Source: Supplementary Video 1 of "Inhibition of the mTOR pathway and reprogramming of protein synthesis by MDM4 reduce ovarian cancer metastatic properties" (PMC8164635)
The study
The authors engineer epithelial ovarian cancer cell lines to express extra MDM4, a protein best known as a p53 inhibitor, or an Empty Vector control, and test migration, invasion, spread in mice and mTOR signalling. The cells here are human SK-OV-3, which lack p53.

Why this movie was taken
To compare migration in a scratch-wound assay with and without rapamycin, an mTOR inhibitor. Confluent cells were scratched with a pipette tip and given 100 nM rapamycin or vehicle (DMSO). Four panels: upper left, Empty Vector + DMSO; upper right, MDM4 + DMSO; lower left, Empty Vector + rapamycin; lower right, MDM4 + rapamycin. Cells appear green, probably a GFP label, though the legend does not say. Circles and coloured lines look like tracking-software spots and tracks; their colour code is not given. Methods state a 4x objective and one image every 45 min; the legend says 15 h after the scratch. No clock or scale bar is visible, and the interval between the 18 movie frames is not confirmed.

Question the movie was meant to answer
How do cells at the scratch edges move over time in each of the four conditions, and does rapamycin alter this differently in Empty Vector and MDM4 cells?

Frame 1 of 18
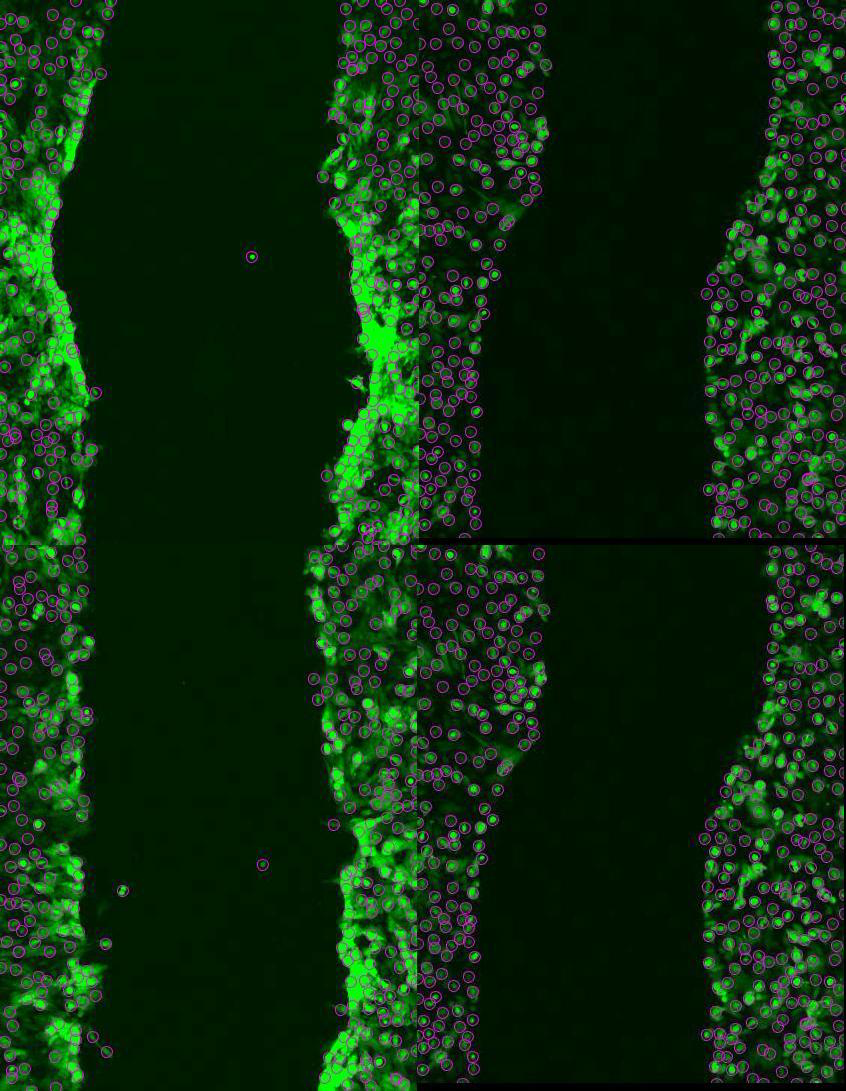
SK-OV-3 ovarian cancer cells form a confluent sheet that the scratch has split into two facing edges. In such assays, freed edge cells normally polarise toward the open space, extend Rac- and actin-driven lamellipodia, grip the substrate through integrins and pull forward, while followers move up behind them. Because these cells lack p53, any effect of extra MDM4 on this migration should be p53-independent. Rapamycin tests whether it depends on mTOR: the drug inhibits mTORC1 acutely and, with long exposure in some cells, mTORC2, which influences actin and Akt.

All four wounds are still open, with almost no cells inside and no tracks yet showing sustained movement. The Empty Vector cells crowd into dense, bright bands along much of their margins, probably where the scratch pushed the sheet back or it retracted; a few isolated cells remain in the gaps. The MDM4 cells look more evenly spaced up to the edge, but label or display differences could contribute, so brightness says nothing about MDM4 level.

The two MDM4 panels show nearly identical cell arrangements and wound outlines, as if they were the same field, so they cannot yet be treated as independent DMSO and rapamycin cultures.

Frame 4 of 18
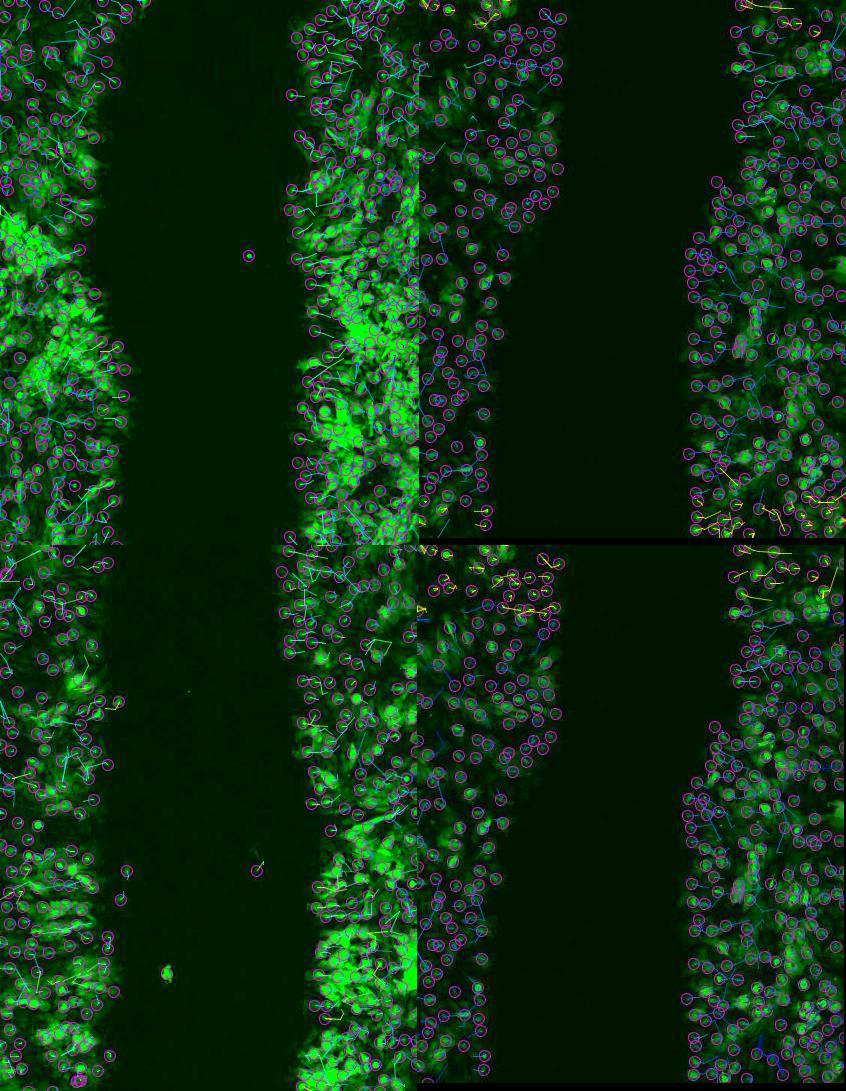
The edge cells have begun migrating: both margins of every wound advance, so the gaps narrow from each side. The fastest change comes in the first step, when the Empty Vector cells' compact bands loosen into separate, elongated cells with tapered protrusions facing the gap; slower advance follows. That early jump occurs in every panel and probably combines respreading of retracted sheet with true crawling, though a longer first interval is possible, so it should not be read as migration speed alone. Many tracks at the vehicle-treated margin point into the wound, while those behind are more mixed, suggesting that free space polarises front cells first. The isolated round cell in that gap barely moves.

Empty Vector cells advance under rapamycin too, but already more slowly: they have closed about 18% of their gap, against 28% with vehicle, so the drug slows the response without blocking it. In their gap a weakly labelled cell gives way to two that separate, perhaps by division, and a bright compact cell appears well ahead of the margin where none was visible before, so it probably settled from the medium rather than crawling out of the sheet.

The MDM4 sheet has closed about 16%, close to the rapamycin-treated cells. Its two panels also change nearly cell for cell, strengthening the suspicion of a duplicated field and leaving rapamycin's effect on MDM4 cells unresolved.

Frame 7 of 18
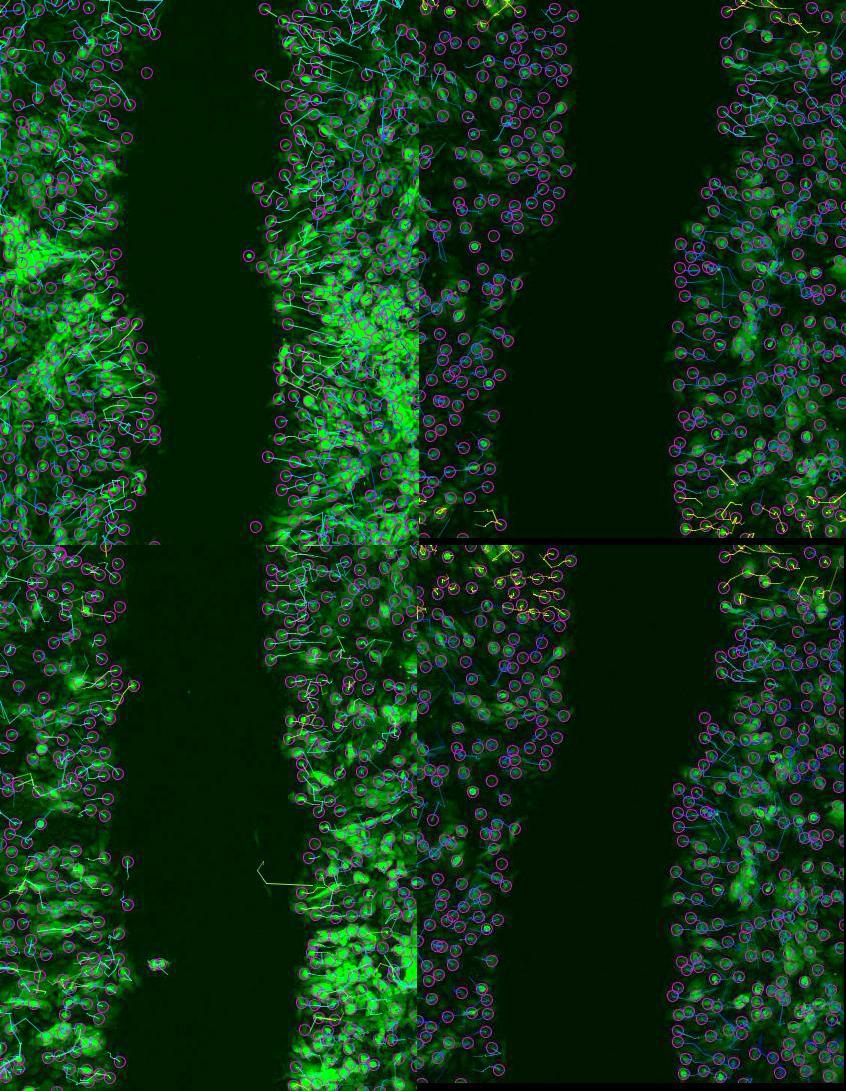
The edge cells have moved from initial respreading into steady, directed migration. Among Empty Vector cells in DMSO, both margins keep advancing at a fairly even pace, and front-row tracks have lengthened into nearly parallel paths across the wound. Several rows behind now point the same way, so followers are joining in, probably through adhesion to leaders and the space those leaders vacate. The round cell in this gap still has not moved; the sheet has come to it, so it is probably poorly spread or dying.

Under rapamycin, Empty Vector margins also advance, but they close roughly half to two-thirds as much distance. This fits mTOR supporting sustained motility, perhaps through protein synthesis or actin control, though the cultures' different packing could also contribute. One isolated cell there flattens and extends protrusions, so spreading remains possible.

MDM4 cells advance more slowly than vehicle-treated Empty Vector cells, giving no sign of faster migration so far. Their two panels still match, so they offer no rapamycin comparison.

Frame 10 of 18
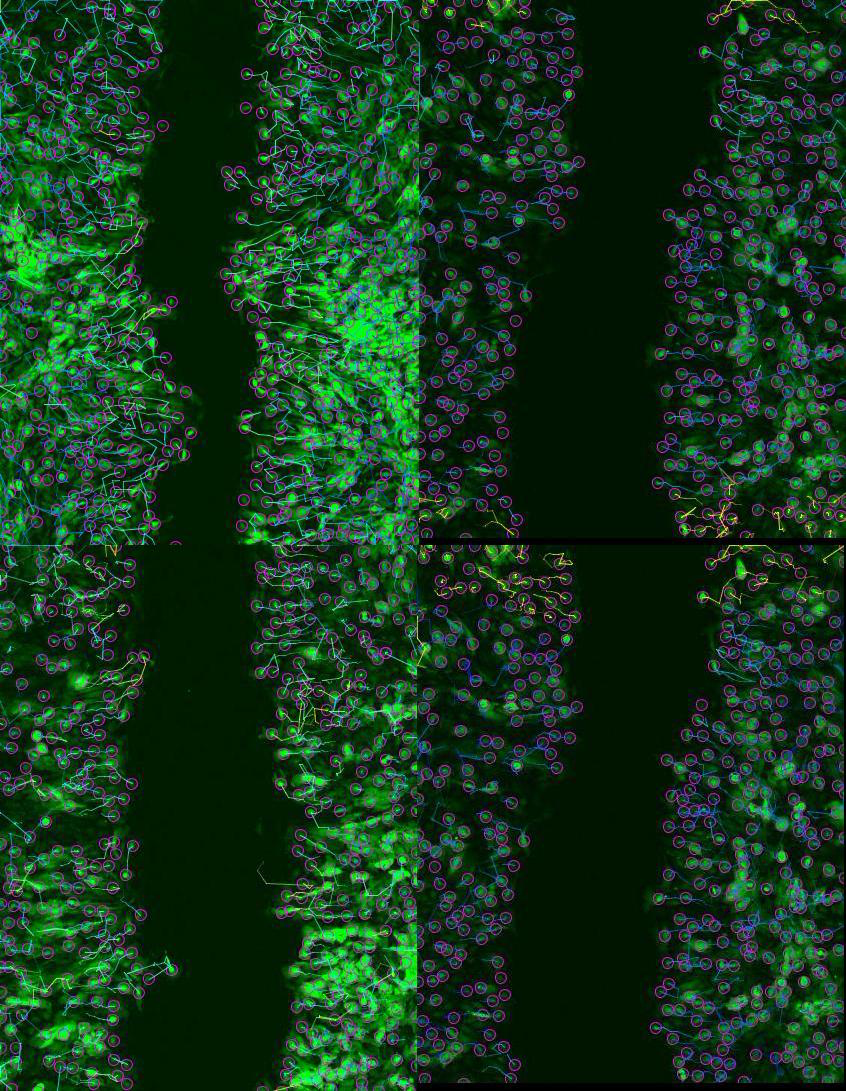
Vehicle-treated Empty Vector cells still set the pace: their margins narrow the remaining gap by roughly two-fifths without slowing, and broad groups of front cells now project ahead of their neighbours. Such bulges suggest locally coordinated migration, with the cells behind drawn forward through adhesions or pushed by crowding. The advancing sheet has overtaken the stationary round cell. Because the fronts have not met, contact inhibition between them cannot yet be acting.

Under rapamycin, Empty Vector cells close about half as much distance. Part of their most densely packed stretch advances only about half as far as most of that margin, but another equally dense part keeps up, so crowding alone does not set the pace. The bright cell that settled in this gap now edges further into the wound. Inward movement fades quickly behind the front here, whereas with vehicle the rows behind move nearly as fast as the leaders, so fewer followers may be recruited under the drug.

The MDM4 sheet narrows its gap by much the same distance as rapamycin-treated Empty Vector cells, with both margins contributing, and its rear rows move inward too. Its two panels still match, so rapamycin sensitivity remains untestable here.

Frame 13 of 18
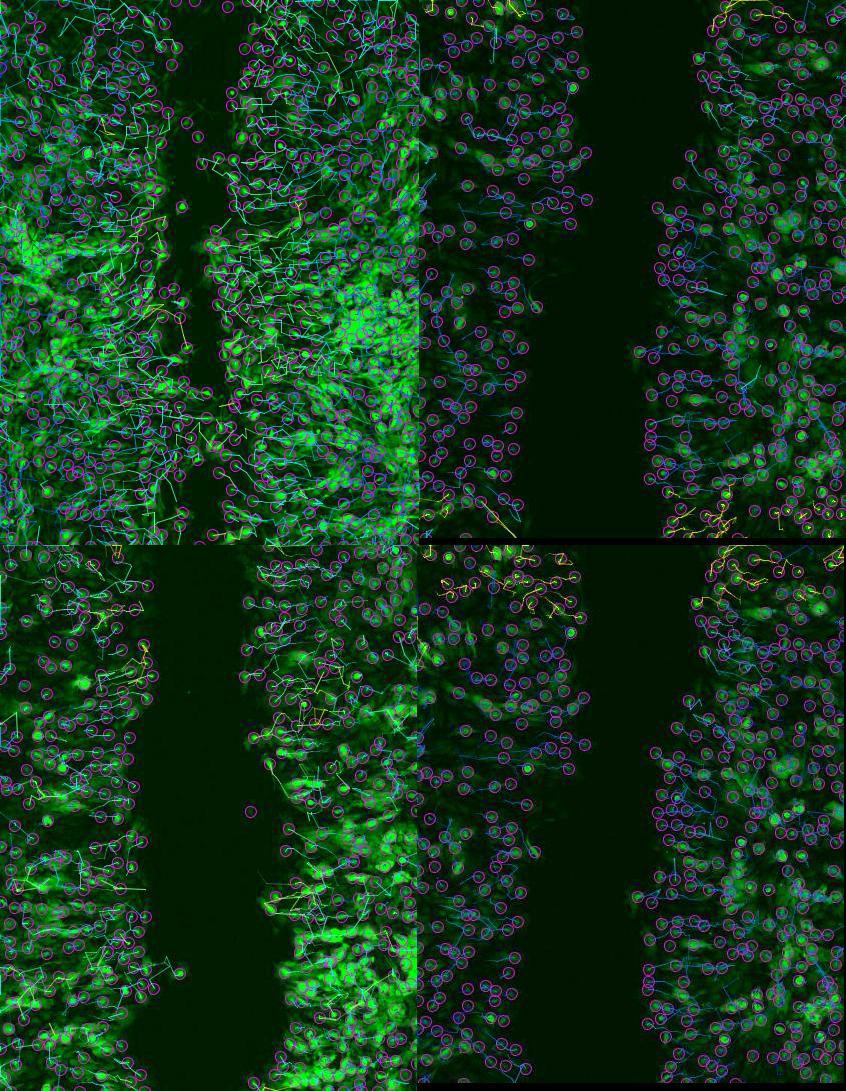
Vehicle-treated Empty Vector cells have begun to close their wound. The bulge seen earlier reaches the opposite margin first, and more cells then fill the bridge, dividing the gap into two narrowing openings. The first contacts do not produce visible retraction. Contact inhibition of locomotion could now redirect these cells, or new cadherin contacts could hold them together, but nuclear-scale tracks cannot show which. Elsewhere a few front cells move ahead of their neighbours, and one turns partly along the gap before reaching the other side, so guidance by the sheet is loose.

Under rapamycin, Empty Vector cells still face a wide, continuous gap, narrowing about two-fifths as much. Most of their dense stretch now advances about as far as the looser margin, so packing slowed it only locally and for a time. The bright isolated cell keeps moving into the wound at roughly the margin's pace and stays ahead of it; because it arrived separately, it is not evidence of a leader pulling the sheet.

The MDM4 sheet keeps narrowing its gap at a pace close to that of rapamycin-treated Empty Vector cells, from both margins but somewhat more from one. Its panels still match, leaving drug sensitivity unresolved.

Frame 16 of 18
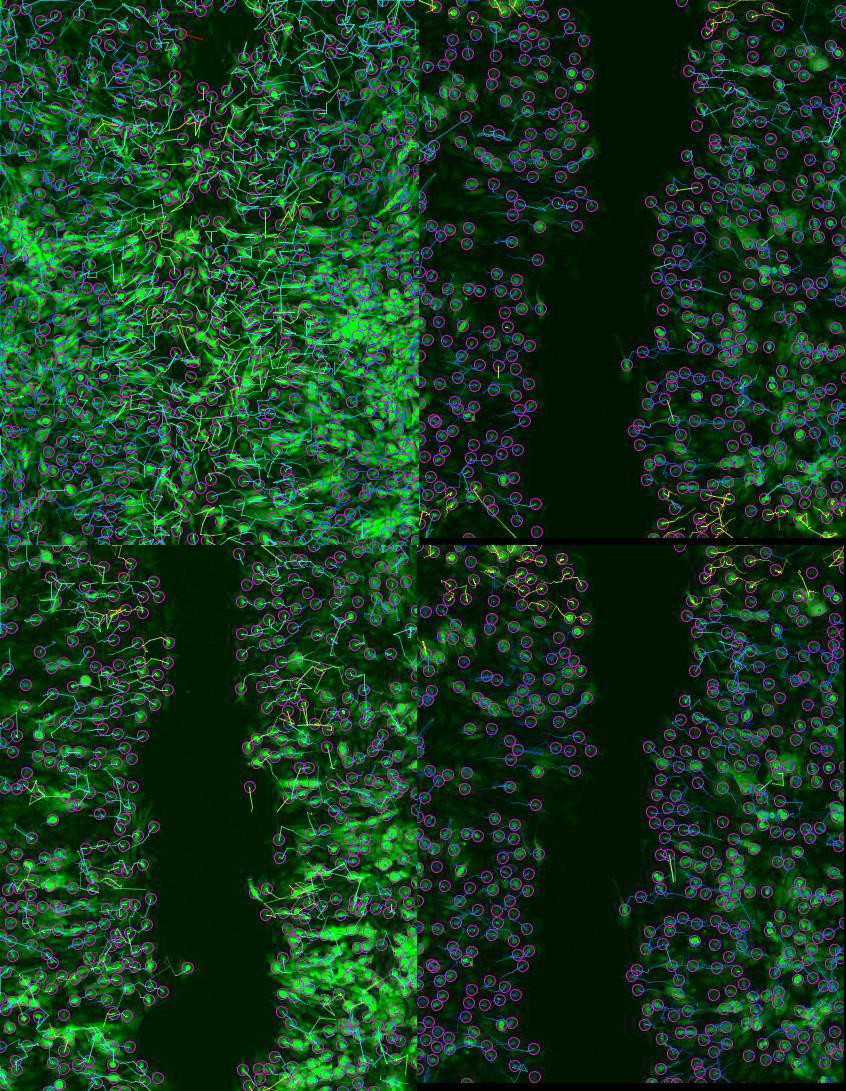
Vehicle-treated Empty Vector cells have nearly healed their wound. Cells first bridge a second place, leaving a pocket that neighbours fill from its sides and ends, so closure spreads from several contacts; only one end stays clearly open. The merged cells neither pull back nor reopen a gap, and their tracks become bent and mixed where the fronts met. This fits loss of free space as a directional cue, with contact inhibition of locomotion possibly redirecting protrusions, though the tracks cannot separate these. From here, gap width would understate these cells' motility.

Under rapamycin, Empty Vector cells keep advancing slowly across a continuous gap, and the dense stretch now gains about as much as looser regions. The weakly labelled isolated cell keeps travelling along the gap rather than across it, faster than before, so this cell can still crawl under the drug without sharing the sheet's direction.

The MDM4 sheet advances at a similar slow pace, with one cell stretching ahead, and remains far from closure. Behind that margin a spread cell rounds into a compact, bright body, as cells do on entering mitosis, so the cells are probably still cycling. Its panels still match, so the movie cannot show whether rapamycin affects these cells.

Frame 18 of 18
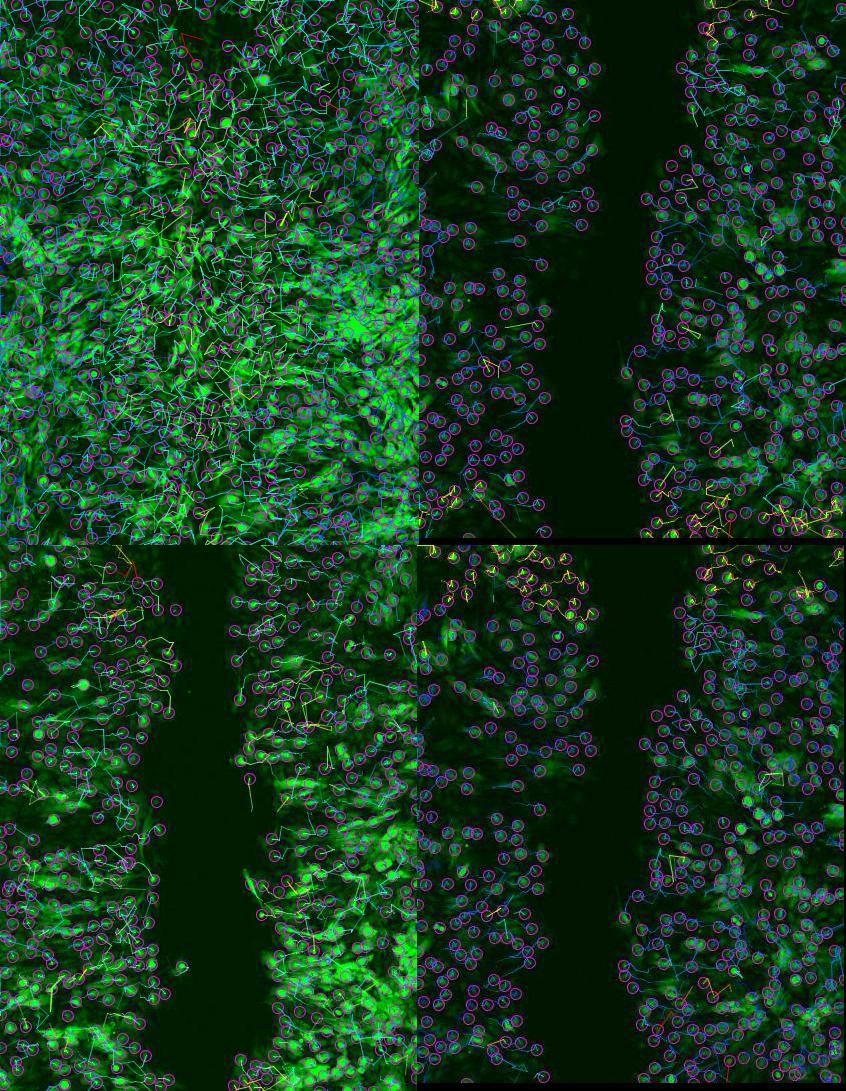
Vehicle-treated Empty Vector cells have restored an essentially continuous sheet, filling most of the last open end. Where the fronts merged, they keep shifting position, but their tracks bend and cross instead of running across the wound. Motility therefore outlasts closure, while shared direction fades as free space disappears.

Under rapamycin, Empty Vector margins gain a little more ground, leaving a continuous gap. The bright isolated cell stops advancing and slips slightly back, while the weakly labelled one still moves along the gap, nearing a projecting part of the sheet. Slowed but persistent crawling fits mTOR supporting efficient migration without being essential for it, although packing differs between these single fields.

The MDM4 sheet gains about as much ground as those rapamycin-treated cells and also ends far from closure, consistent with MDM4 restraining migration independently of p53. Dampened mTOR signalling could be one route, since MDM4 can bind and inhibit mTOR without p53 in other nutrient-deprived cells (PMC5341177); that would predict little further slowing by rapamycin. This movie cannot test it: even the rounded cell behind one margin is replaced by two adjoining bodies, evidently a division, at matching positions in both MDM4 panels.

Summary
SK-OV-3 sheets close a scratch by polarising edge cells into free space; cells behind then follow, probably through adhesions and the space leaders vacate. Hours below assume 45 min per frame; if the movie spans 15 h, they run about a fifth later, or the large first step covers a longer interval.

By frame 4 (about 2 h), both margins of every wound had advanced, partly because compact Empty Vector bands respread, and vehicle-treated Empty Vector cells already led. By frame 7 (4.5 h), front cells and several rows behind moved steadily inward. The vehicle-treated gap was roughly halved at frame 7, first bridged by frame 13 (9 h), nearly closed by frame 16 (11 h) and essentially continuous by frame 18 (13 h), when tracks bent and crossed.

Under rapamycin, Empty Vector cells kept crawling at about half the vehicle pace and still faced a gap of nearly 40% of its starting width. The MDM4 sheet moved at a similar pace and ended at a little over 40%. At least one MDM4-panel cell rounded and divided late (frames 15 to 18), so proliferation could contribute slightly to closure.

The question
Partly answered. In all panels edge cells move into the wound. Vehicle-treated Empty Vector cells close it, whereas rapamycin-treated Empty Vector and vehicle-labelled MDM4 cells narrow theirs by only about 55 to 65% (frames 1, 7, 10, 16 and 18). These fields therefore suggest that rapamycin slows Empty Vector cells and that MDM4 slows migration to a similar degree without p53. In other, nutrient-deprived cells MDM4 binds and inhibits mTOR independently of p53 (PMC5341177), which could link the two effects, but nothing here reports mTOR activity. Single fields, different packing and unknown replicates limit both claims.

Whether rapamycin acts differently on MDM4 cells is not answered. The two MDM4 panels match in cell positions, wound outline and even a cell division throughout, apparently one field shown twice with a slight offset; their similarity cannot be read as drug insensitivity.

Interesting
First, under rapamycin inward movement fades more steeply behind the Empty Vector front than in the vehicle-treated or MDM4 sheets (frames 7 to 14). The drug may weaken follower recruitment, through adhesion or traction. A lag of densely packed cells is only local: one part trails, while another equally dense part keeps up. Confidence is low to moderate, since track overlays blur the motion; matched densities, with E-cadherin and traction imaging, would test it.

Second, rapamycin-treated Empty Vector cells stretch across the wound axis at least as strongly as vehicle-treated ones (frames 7 and 10), and still do at frame 18, with short, inward tracks. The drug may reduce speed more than polarity, although one isolated cell travels along the gap through most of the movie. Confidence is moderate; measure speed and directionality separately, stain Golgi orientation, and compare raptor with rictor knockdown.

Third, vehicle-treated Empty Vector cells keep moving after their fronts merge but lose common direction (frames 16 and 18). Free space may guide them, with contact weakening that cue. I am fairly sure of the disorder, though crowding could cause tracking errors. Sparse nuclear and membrane labels with faster imaging, plus laser removal of neighbours, would test whether direction returns.

